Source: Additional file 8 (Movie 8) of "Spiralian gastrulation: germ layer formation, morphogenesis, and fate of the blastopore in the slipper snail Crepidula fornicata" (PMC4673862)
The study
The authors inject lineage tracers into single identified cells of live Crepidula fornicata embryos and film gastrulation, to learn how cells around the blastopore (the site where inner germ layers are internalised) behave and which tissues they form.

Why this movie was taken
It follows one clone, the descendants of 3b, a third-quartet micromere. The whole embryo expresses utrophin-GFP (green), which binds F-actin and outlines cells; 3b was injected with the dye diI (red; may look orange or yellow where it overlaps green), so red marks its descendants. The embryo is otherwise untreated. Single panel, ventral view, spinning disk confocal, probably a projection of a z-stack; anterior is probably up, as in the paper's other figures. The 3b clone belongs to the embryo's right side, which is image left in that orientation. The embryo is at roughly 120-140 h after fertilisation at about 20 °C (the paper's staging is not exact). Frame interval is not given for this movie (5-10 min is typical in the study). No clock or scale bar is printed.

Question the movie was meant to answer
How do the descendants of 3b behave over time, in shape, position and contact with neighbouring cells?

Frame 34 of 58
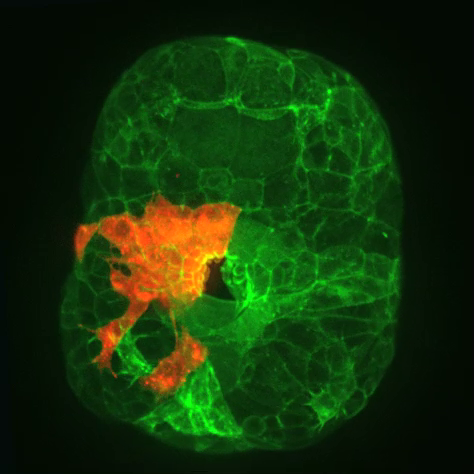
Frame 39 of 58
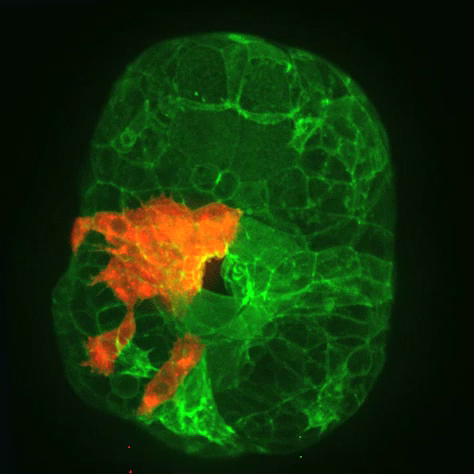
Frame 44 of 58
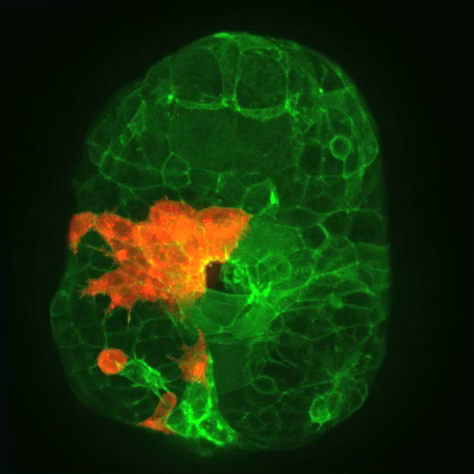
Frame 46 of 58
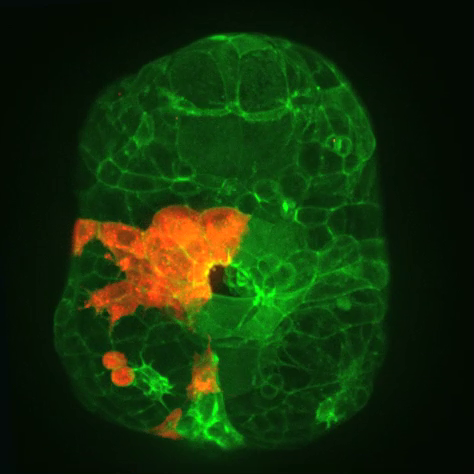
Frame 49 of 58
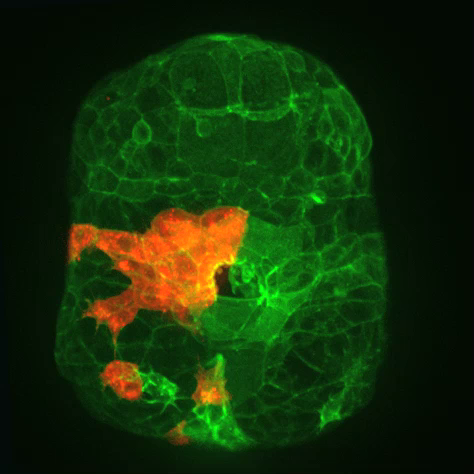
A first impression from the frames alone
Mitotic rounding may be what finally cuts the flank cell loose. Seen: the cell is spiky and still joined by a narrowing neck through frame 41. By frame 43 it is a smooth sphere with no visible link, and the clone keeps only a dangling thread. By frame 46 it is two smaller spheres. Rounding and loss of the tether therefore fall in the same short interval. Established: cells entering mitosis commonly round up by cortical tension and reduce their adhesions. Inference: mitotic entry may help break an already thinned connection, so cell-cycle timing could set when a mesenchymal cell leaves. The posterior pair left without rounding, so mitosis is not the only exit route.

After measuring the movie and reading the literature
Snail cell's last thread parts during mitotic rounding
In one snail embryo, a crawling cell's link to its sister cells had already thinned to a thread before the cell rounded up to divide; the thread parted during rounding, but the cell kept touching another neighbour and its daughters soon showed a new thread to the sister cells.

The tests that would show cause, namely a chromatin marker, faster filming, blocked cell-cycle entry and many cells, cannot be run on this movie. What can be checked is order and necessity. This is one cell in one embryo.

The flank cell of the 3b clone stretches away on a neck 10-13 pixels wide in frames 34-37. The neck narrows to 8, 6 and 2 pixels in frames 38-40 and is a thread at frame 41. During this time the cell is spiky and elongated. It rounds in frames 41-44 (circularity 0.58, 0.78, 0.87, 0.90), is two spheres at frame 46 and has re-spread by frame 49. The time stamps of Figures 9 and S9 imply about 5 minutes per frame, so thinning leads rounding by 15-20 minutes. The thread is still visible at frame 42 and has parted at frame 43. Division is near certain from shape, though chromatin was not imaged.

Did rounding cut the thread? In its favour, link loss speeds up as rounding begins: the link keeps about 0.7 of its strength per frame up to frame 41, then 0.58 and 0.19. Against, only 1 of 2 completed separations from the clone had rounding. The posterior pair's link faded to background by frames 37-38, also fastest at the end, with no sphere visible, and those two cells later parted from each other without rounding. A third flank cell is only thinned to a thread when the movie ends. In Movie 7, mitoses in the anterior bands were not seen to release cells. Rounding is not needed for separation; help with this last break is about an even bet.

Two features limit the idea of mitotic release. The cell stayed in contact with a bright-green neighbour in all 21 frames from 38 to 58. Cultured mitotic cells likewise strengthen cell-cell adhesion. And a second thread, from a more lateral part of the clone, reaches the daughters from frame 49: its weakest red is 24-39, against 9-16 along unlabelled control paths. Overlap in projection without true contact is possible, and before frame 49 bleed-through is not excluded. The cell was thus probably not cut loose for good.

The paper prints the two-sphere stage unmarked (Fig. 9y). It describes proliferation, loosened contacts and rounding before ingression, then dispersal by filopodia; I found no account of tether loss at division. Division near detachment is known and not obligatory in neural crest, and rounding can follow adhesion loss. What is left as new is a single instance in a snail. That cell-cycle timing sets when cells leave is not supported.

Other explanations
1. Coincidence: the thinning thread would have broken at about f43 anyway. For: most thinning came before rounding, and the posterior thread broke with a similar late speed-up and no rounding. Against: the break falls within the two or three frames of rounding, and the stump retracts as the cell rounds. About 40%.

2. Reverse causality: tether loss triggers rounding. For: partial de-adhesion rounds interphase HeLa cells (PMC10165398). Against: rounding is visible at f42 while the thread remains, the cell divides 3 frames later, and the posterior cells did not round after losing theirs. About 5%.

3. The original thread only fades or leaves the stack. Against: it has a visible retracting stump, and the later thread starts about 20 px more laterally. About 5% as the main account; it cannot be excluded in a projection.

4. The second thread is bleed-through from an ectoderm border or only overlaps the daughters in projection. For: it follows a green border, and at f44-48 its weakest red is 13-18, no better than borders. Against: from f49 it is 24-39 against 9-16 for control paths. Bleed-through is therefore unlikely after f49; overlap without contact stays possible.

5. Cell death. Against: two equal spheres re-spread into protrusive cells. Under 2%.

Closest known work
Nearest, opened at passages: PMC11178358. Mouse cranial neural crest delamination depends on the cell cycle; it summarises chick work in which some premigratory cells round in mitosis and half of tracked delaminating trunk cells show division. Same: division near detachment, not obligatory. Differs: vertebrate cells leaving an epithelium. Left as new here: one snail mesenchymal cell, already on a thread, parting during rounding while keeping a different neighbour.

PMC4673862 (source, opened): same movie; proliferation, rounding and dispersal, not tether loss at division.

PMC10165398 (opened at passages): rounding HeLa cells leave retraction fibres in mitosis and after forced de-adhesion. Same shape sequence; culture.

PMC10104879 (opened at passages): mitotic cells weaken matrix adhesion and strengthen cell-cell adhesion. Fits the kept contact; argues against general release; culture.

PMC9106588, PMC7423972 (seen in search only): adhesion loss at mitotic entry, rounding mechanics.

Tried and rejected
My first draft called link decline smooth with no step at rounding; the ratio test shows it speeds up at f42-43, which favours a contribution of rounding, so I withdrew that statement. I also first counted a third flank cell as separated at f58; its link is still 46, above background, so it is only thinned to a thread at the end of the movie and is no longer counted. Link measures before f32 were discarded because the target sat on a filopodium. Shape contours before f39 needed a hand-set cut across the neck. Tested whether the rounded cell was isolated: it was not. Tested bleed-through for the second thread: unlikely from f49, not excluded before. Other movies give no repeat.

